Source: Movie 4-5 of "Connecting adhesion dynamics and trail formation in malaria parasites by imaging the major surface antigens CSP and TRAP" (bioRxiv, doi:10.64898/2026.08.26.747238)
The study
The authors tag surface proteins of Plasmodium berghei sporozoites, the stage injected by mosquitoes, and film them gliding on glass to study how they attach to the surface and how material comes to be left along their path.

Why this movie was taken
The two sequences are example sporozoites used for kymographs (intensity along the tracked path against time). Untreated sporozoites from mosquito salivary glands carry an extra copy of circumsporozoite protein fused to GFP (CSP-GFP); CSP is a membrane-anchored protein covering most of the parasite surface. Imaging is orbital ring TIRF, which excites only fluorophores close to the glass. Contrast appears inverted, so dark means more CSP-GFP signal. Two panels side by side show separate sporozoites, probably movie 4 left and movie 5 right (order not labelled). The right panel is blank by the last frame. Frames are 0.5 s apart; the clock, read as min:s, runs 00:00 to 01:50. Scale bars 5 µm.

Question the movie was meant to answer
Where is CSP-GFP signal found on and around a gliding sporozoite, and how does it change over time?

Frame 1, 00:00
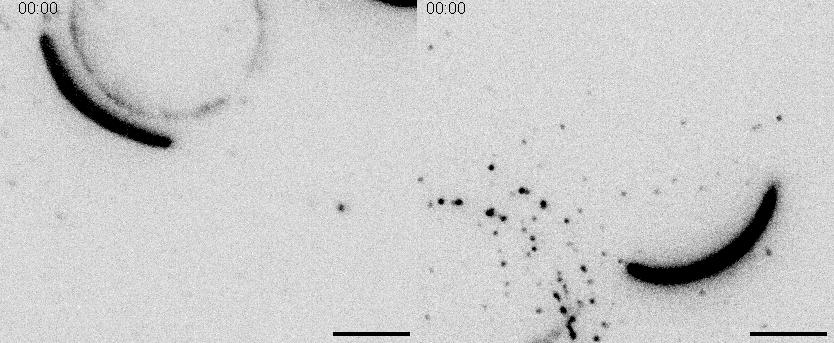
A *Plasmodium* sporozoite is a single crescent-shaped cell that moves without cilia or a change of shape. In other work, myosin anchored beneath the plasma membrane drives short actin filaments rearward; adhesins such as TRAP link this flow to the substrate, so the cell glides forward at about 1-2 µm/s, usually in circles on glass because the body is curved. CSP forms its dense coat and is known to be shed behind gliding parasites. CSP-GFP under TIRF therefore reports coat close to the glass and coat material left on it, and the movie can test where and when deposition occurs.

Both sporozoites, each roughly 10-11 µm end to end, lie with CSP-GFP intense along their whole length, so much of the body is near the glass; display saturation hides any finer adhesion pattern. Beside the left parasite, a faint, patchy arc of CSP-GFP curves much as the cell does, with gaps suggesting uneven deposition. It is probably a trail from an earlier lap, by this cell or a neighbour. Around the right parasite the glass instead carries scattered puncta, possibly shed membrane or protein clusters, whose origin is unknown. A single frame cannot show whether either cell is gliding, or which end leads.

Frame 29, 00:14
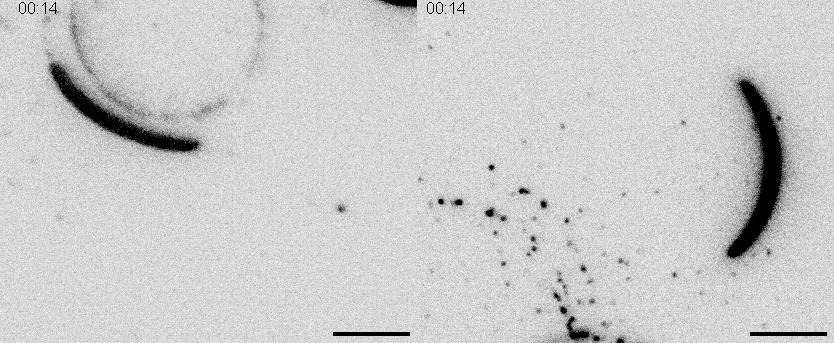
Both sporozoites are gliding forward, so the leading ends are now clear: each cell advances along its own curve toward the end furthest from the vacated glass. The right parasite moves about 7 µm in 14 s, at 0.3-0.4 µm/s until about 00:08, then speeding up to about 0.8 µm/s. The left covers only about 2 µm, at 0.15 µm/s. Front and rear move together without obvious shape change, as expected if the motor pulls a stiff body. Changing adhesion strength, with sites releasing more or less readily, probably sets these speeds, but CSP-GFP reports coat rather than force.

The pale arc stays fixed while the left cell slides past, confirming that it is material on the glass. Behind the right parasite's rear, separate puncta emerge rather than a continuous trail, and their hold on the glass can fail. One clears the rear by 00:04 and vanishes between two frames at 00:07, and a neighbouring pair abruptly loses part of its signal near 00:06, while spots around them persist. These fragments probably let go. Another appears on already vacated glass at about 00:09, perhaps loose material settling. Whether the emerging puncta are freshly shed or older deposits being uncovered is still open. Additional dense signal near the lower puncta probably belongs to another sporozoite only partly in view.

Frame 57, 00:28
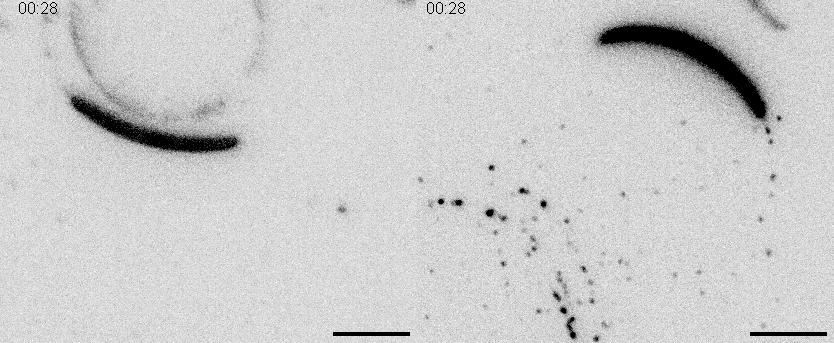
The right sporozoite continues its circular glide and leaves CSP-GFP as discrete packets along its track. It covers about 10 µm in 14 s, advancing quickly at first (about 1 µm/s), slowing to roughly 0.5 µm/s, then recovering to about 0.8 µm/s. Puncta emerge one after another from under the rear. Around 00:23 the rear narrows toward a spot that is separate by 00:25, on glass that looked bare before the front crossed it. This favours fresh shedding, probably as coat-bearing membrane drawn out at a rear contact until it releases. Puncta exposed elsewhere along the track could be older, and a neighbouring spot was there before the rear passed. Most puncta hold their place, but of a pair cleared by 00:18 one member disappears within half a second at about 00:19 while the other stays, so it probably detached or collapsed into its neighbour.

The left parasite creeps forward about 2.5 µm at a steady 0.2 µm/s, with no conspicuous new trail. Its slight fading could be bleaching or reduced closeness to the glass.

The dense object beside the lower puncta moves out of view by about 00:21, supporting a second sporozoite; a chain of puncta remains near its path. A much dimmer elongated body enters outside the right cell's circle at about 00:24, probably another sporozoite held farther from the glass.

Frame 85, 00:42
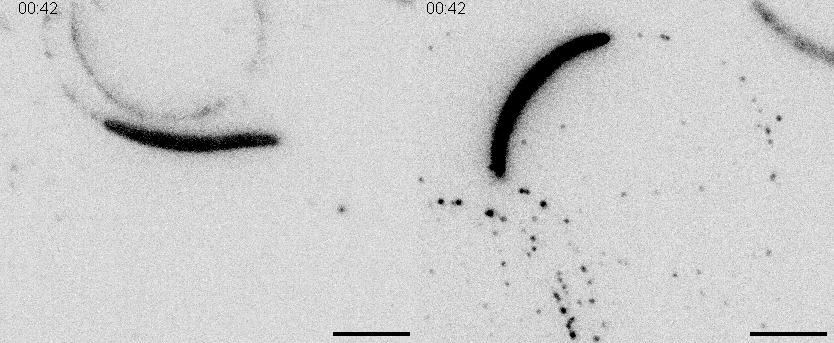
Both sporozoites keep gliding and now leave different deposits. The left parasite still creeps at about 0.2 µm/s, but a faint, nearly continuous CSP-GFP streak lengthens over the glass its rear vacates, so its coat is probably spreading into a thin film, although older material being uncovered remains possible. Its front bends slightly outward, giving a shallow S shape, and heads away from the old arc; perhaps the tip has attached off the circular path, so the body is more flexible than my stiff-body description suggested.

The right parasite covers about 12 µm, slowing from about 1 to 0.6 µm/s before regaining speed. Its rear leaves a short string of spots by 00:32, then little until a close pair separates by 00:39, followed by a fainter spot. Release is therefore episodic, with no simple link to speed. Some fragments left earlier now let go: one bright punctum vanishes within a single frame at 00:30, a fainter one along the same track half a second later, and a third, further back, at about 00:36. Their neighbours stay in place and sharp, so this is loss of anchorage (or collapse) of individual fragments rather than bleaching or defocus. Its front has just reached older puncta without visibly stalling. The fainter body beyond it also advances, probably another sporozoite, dimmer or farther from the glass.

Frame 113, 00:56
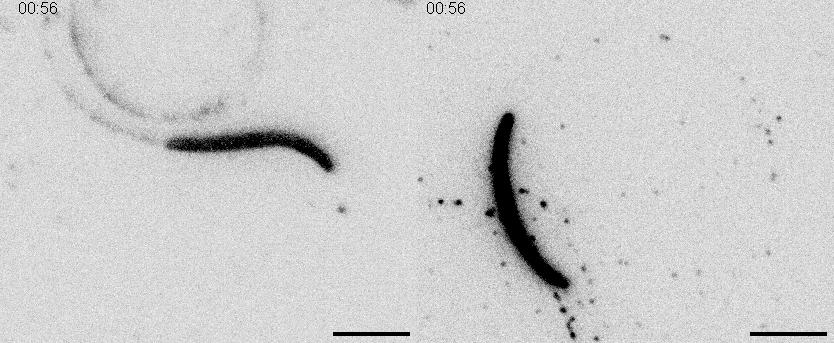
The left sporozoite is now bending against its natural curve. Its front swings away from the old trail until the body forms a clear S with a nearly straight rear, while the cell speeds up slightly, from about 0.25 to 0.35 µm/s. Front adhesions probably hold on a new line, and motor force flexes the body to follow. The continuous CSP-GFP streak lengthens just behind the rear and marks this departing path. The glass ahead of the front looked bare before the cell covered it, so a streak there would be stronger evidence of fresh shedding.

The right parasite advances about 9 µm, slowing from roughly 1 to 0.4 µm/s as its front enters the puncta field, then holding near 0.6. Similar slowing occurred earlier, so the puncta need not be the cause. They stay fixed as the body slides over or past them, showing firm attachment to the glass. Its own rear leaves only a few faint spots, so shedding is sparse here. Attachment of this fresh material is less reliable: the spot left just after the close pair, on glass that was bare before the cell came, vanishes in one step at 00:51, while the pair beside it holds. The dimmer neighbour leaves view without a visible trail.

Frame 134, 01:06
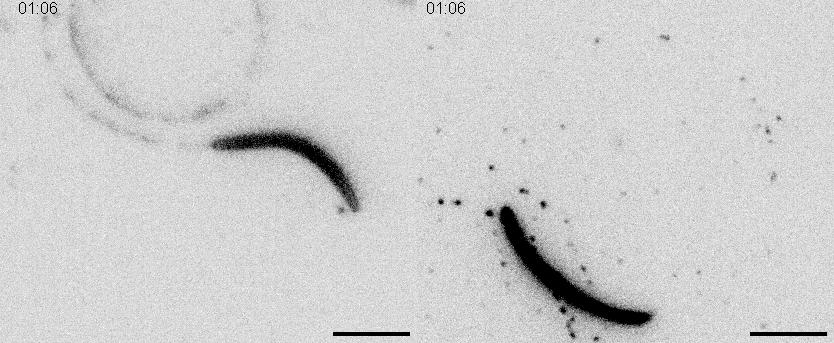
The left sporozoite keeps turning onto its new path: its S resolves into an arc curving opposite to the old trail, while it advances about 3 µm, at roughly 0.3 µm/s and then somewhat faster, 0.4-0.5 µm/s, from about 01:04. My earlier picture of active bending has an alternative, that the crescent is rolling over front first so its natural curve faces the other way. The front tip dims toward the end, so it is probably lifting slightly from the glass. The trail behind the rear becomes fainter and interrupted, suggesting that deposition has weakened. By my estimates the cell has now travelled over one body length, so the newest stretch was probably covered only during the movie, favouring fresh shedding.

The right parasite moves about 6 µm, slowing from roughly 0.8 to 0.3-0.4 µm/s late on. At about 00:57 its rear draws out a thin CSP-GFP tether, under 1 µm long, ending in a spot on the glass. Within a second the tether is gone and only a faint punctum remains, slightly nearer the cell, on glass that was bare before the passage. A strip of coat-bearing membrane held by a last rear contact probably stretched, released and collapsed. The strongest punctum that its rear clears later already bordered the body at 00:56, so it is an older deposit being passed. Little other new CSP-GFP appears despite the slowing, again separating shedding from speed.

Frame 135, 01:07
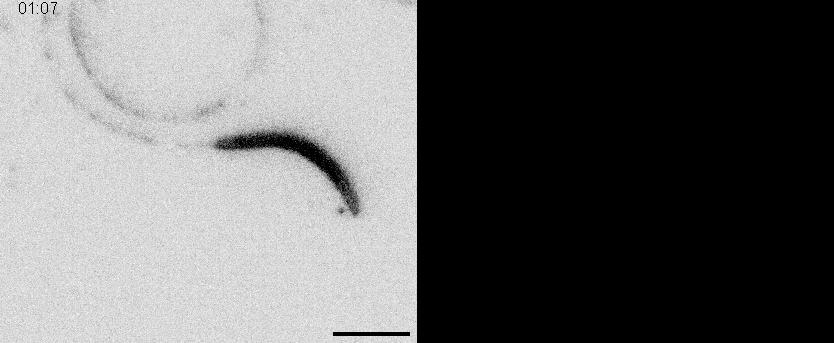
The left sporozoite keeps gliding along its new curve. Front and rear each advance about 0.2-0.3 µm in half a second, 0.4-0.5 µm/s. One step is close to the measuring error, but it continues the quickening that began around 01:04, so adhesions are probably releasing a little more readily while the motor keeps pulling. CSP-GFP near the front tip looks slightly stronger, which could mean the tip is settling back toward the glass and would make the lift I suggested at 01:06 brief. Over so few frames, though, this is hard to separate from flicker.

A small CSP-GFP punctum beside the tip stays fixed as the front passes. It has been on the glass since the start of the recording, long before the cell arrived, so it is an older deposit and not material released from this tip. The faint, broken outer streak still leads toward the rear, separate from the older circular trail, with no clear new deposit.

The right panel goes blank because its recording ends, so that parasite's disappearance says nothing about detachment or loss of CSP-GFP.

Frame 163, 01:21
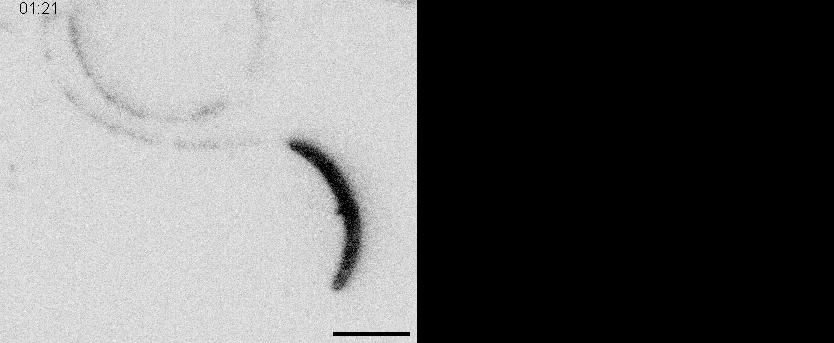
The left sporozoite has completed its change of turning direction: its straight rear has been drawn into the bend, and the whole cell is now one smooth crescent curving opposite to the old circular trail. A relaxed crescent fits the idea that the cell rolled over so its natural curve faces the other way, and weakens sustained active bending, though the roll itself is not visible.

The parasite advances about 5 µm, speeding up to roughly 0.7 µm/s at first, then slowing to 0.2-0.3 µm/s after about 01:14. Front and rear slow together, probably because adhesions release less readily.

Its rear uncovers a new stretch of faint, nearly continuous CSP-GFP film, so shedding resumed after the weak phase. The film fades in the last few micrometres, laid down as the cell slowed, so slower gliding again does not mean more deposit. The punctum stays fixed along the inner side as the body slides past, so it is anchored to the glass rather than carried on the coat.

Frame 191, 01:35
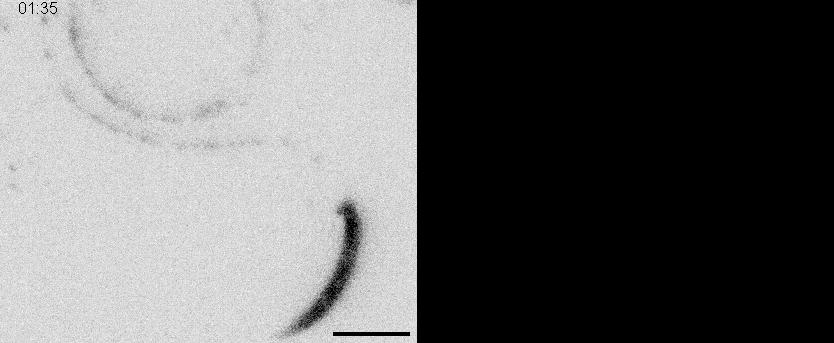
The left sporozoite makes a slow-then-fast glide along its new circle. It creeps at about 0.2-0.3 µm/s until roughly 01:30, then accelerates, its rear covering the last 2-3 µm at nearly 1 µm/s. Front and rear at first speed up together along the same curve, so the crescent shape persists, supporting a relaxed body. Probably a limiting adhesion released and let the motor drive the cell faster, although adhesions themselves are not labelled; in other work, drops in traction precede speed peaks [PMC12884444]. From about 01:34 the two ends part: the forward limit of CSP-GFP stops while the rear keeps moving fast, and the footprint shortens from about 11 to 10 µm. As the front tip also dims and tapers, it is probably lifting from the glass.

The new CSP-GFP trail is a broken line of faint spots. One emerges behind the rear around 01:32, near where the slow phase ended, and stays on the glass; the stretch crossed fastest looks almost bare. Coat shed at a lingering rear contact could explain this, but the slow stretch at 01:21 also left little, so speed alone still does not predict deposition.

The fixed punctum has now been passed by nearly the whole body and sits beside the rear, confirming firm anchorage.

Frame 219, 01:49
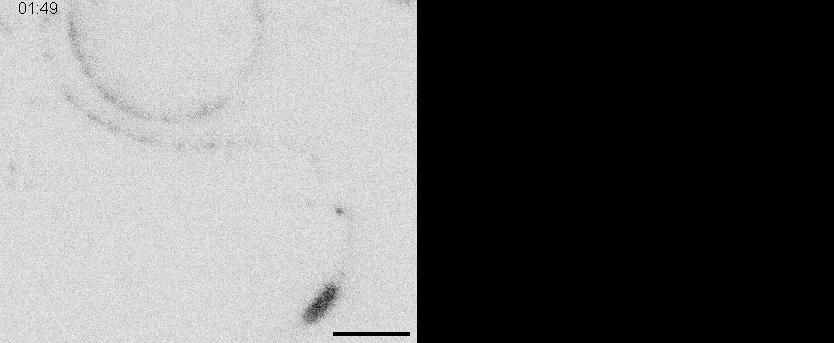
The left sporozoite is peeling off the glass front first while its attached rear keeps gliding. The forward limit of strong CSP-GFP signal draws back about 1.4 µm by 01:37, then barely moves, while the rear advances about 5.5 µm at 0.35-0.5 µm/s. The footprint of coat near the glass shrinks from about 10 to 3 µm and dims. Bleaching or defocus should not shorten the signal from one end, and the trails stay visible, so the front and middle have probably risen beyond the TIRF field as the motor pushes the body through the remaining contact. This extends the tip lifting seen at 01:35. The lifted part is invisible, so its posture is unknown, and full detachment is not shown.

The rear still uncovers a thin, faint, nearly continuous CSP-GFP line along its track, probably fresh coat, so deposition does not need whole-body contact. The fixed punctum is now fully clear of the rear, with a short faint tail toward that line; the rear may have added material there.

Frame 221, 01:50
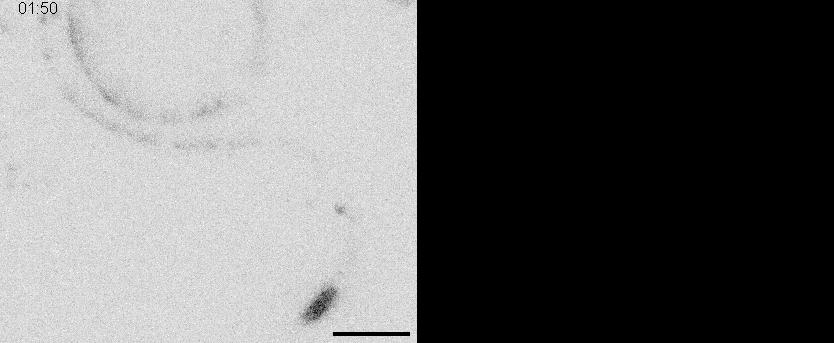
The left sporozoite is still held to the glass by its rear, and the slow peeling continues. In this last second the rear creeps forward by about 0.2-0.3 µm while the forward limit of the CSP-GFP footprint stays put, so the footprint shortens slightly, from about 2.7 to 2.5 µm. The step is small, but it matches the pace of the preceding seconds, so the motor may still be pulling through the remaining contact. The front has not visibly settled back, and the recording ends before showing whether the cell detaches fully or reattaches.

The line behind the rear looks weaker, but the older trails soften too, so this is probably noise or a small focus change rather than loss of shed coat. The punctum, the broken outer trail and the old arc all stay in place.

Across the movie, CSP-GFP marks the coat wherever the body lies near the glass, and it remains behind moving cells as puncta and patchy films. Some of these deposits predate the passage, while others are probably fresh. Most stay anchored, but several puncta behind the right cell vanished abruptly, so attachment of shed material can fail. Deposition varies within and between cells, and speed alone does not predict it.

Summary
Sporozoites usually glide as stiff crescents. In other work, a motor beneath the membrane pulls on surface adhesins while the cell sheds CSP coat. Here CSP-GFP marks coat near the glass.

The right parasite circled at about 0.3-1 µm/s until its recording ended near 01:07, leaving discrete puncta, several of which later vanished from the glass in a single frame (00:07, 00:19, 00:30, 00:36, 00:51). At 00:57 its rear drew out a short tether that collapsed to a faint spot. The left crept at 0.15-0.3 µm/s along an older arc. It then bent into an S (00:42-00:56) and by 01:21 had become a smooth crescent turning the opposite way, with brief fast phases near 01:10 and 01:33. It left a faint, broken film. From about 01:34 its footprint shrank from about 11 to 2.5 µm, probably because the front lifted while the rear kept moving. At 01:50 the rear remained attached.

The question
The movie answers much of it. CSP-GFP covers the whole body wherever it lies near the glass (00:00), and remains outside it as puncta and thin films. Some deposits predate the passage, including the left arc and most of the right puncta field. Others are fresh: puncta on the right cell's path at 00:42 and the straight part of the left outer trail at 01:35 occupy glass that looked bare at 00:00. Over time a deposit does one of two things. Most stay put and fade slowly, but at least six puncta behind the right cell disappear abruptly while neighbours persist, so they probably lose their hold on the glass. At least one of these, lost at 00:51, was fresh. Deposition is intermittent. The left cell's fastest stretch (01:33-01:35) is almost bare, but some of its slow stretches are faint too, and the right cell shows no clear link to speed. Body signal stays saturated on the right but falls on the left, then is lost from the front (01:34-01:50). Saturation hides adhesion patterns. A fixed punctum beside the left cell's path also loses about a fifth of its signal in the first 50 s, so bleaching contributes to the gradual dimming, though lifting may add to it.

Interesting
1. The left parasite reverses its turning sense (00:42-01:21), whereas in other work sporozoites on a flat surface circle mainly counterclockwise [PMC12884444]. As displayed, both cells start counterclockwise. It may have rolled over. I am confident of the reversal, but not of the roll. Fast three-dimensional imaging with a marker on one side of the cell, such as a microtubule label, could test this.

2. The right cell leaves mainly puncta and the left mainly a film. The tether at 00:57 suggests that puncta form when membrane held at a rear contact stretches, breaks and collapses; in companion recordings of CSP-GFP sporozoites, longer tethers behind the rear break up into spots. The film could be finer or more frequent tethers left by a slower cell, or cleaved coat. The difference is clear in these two cells, but its cause is a guess. A membrane dye alongside CSP-GFP, a protease inhibitor, and many more cells would help.

3. The abrupt losses show that shed material can be released from the glass as well as from the cell. I am confident of the losses, but not of whether a fragment floats off or is pulled into a neighbour. Faster imaging with a deeper illumination field could follow the fragments.

4. The left rear keeps advancing after the front loses signal (01:35-01:50), so a contact of about 3 µm may be enough for movement. I am fairly confident of the lifting, less so that the motor drives the motion. Interference reflection or side-view imaging, with actin inhibition, could test both.

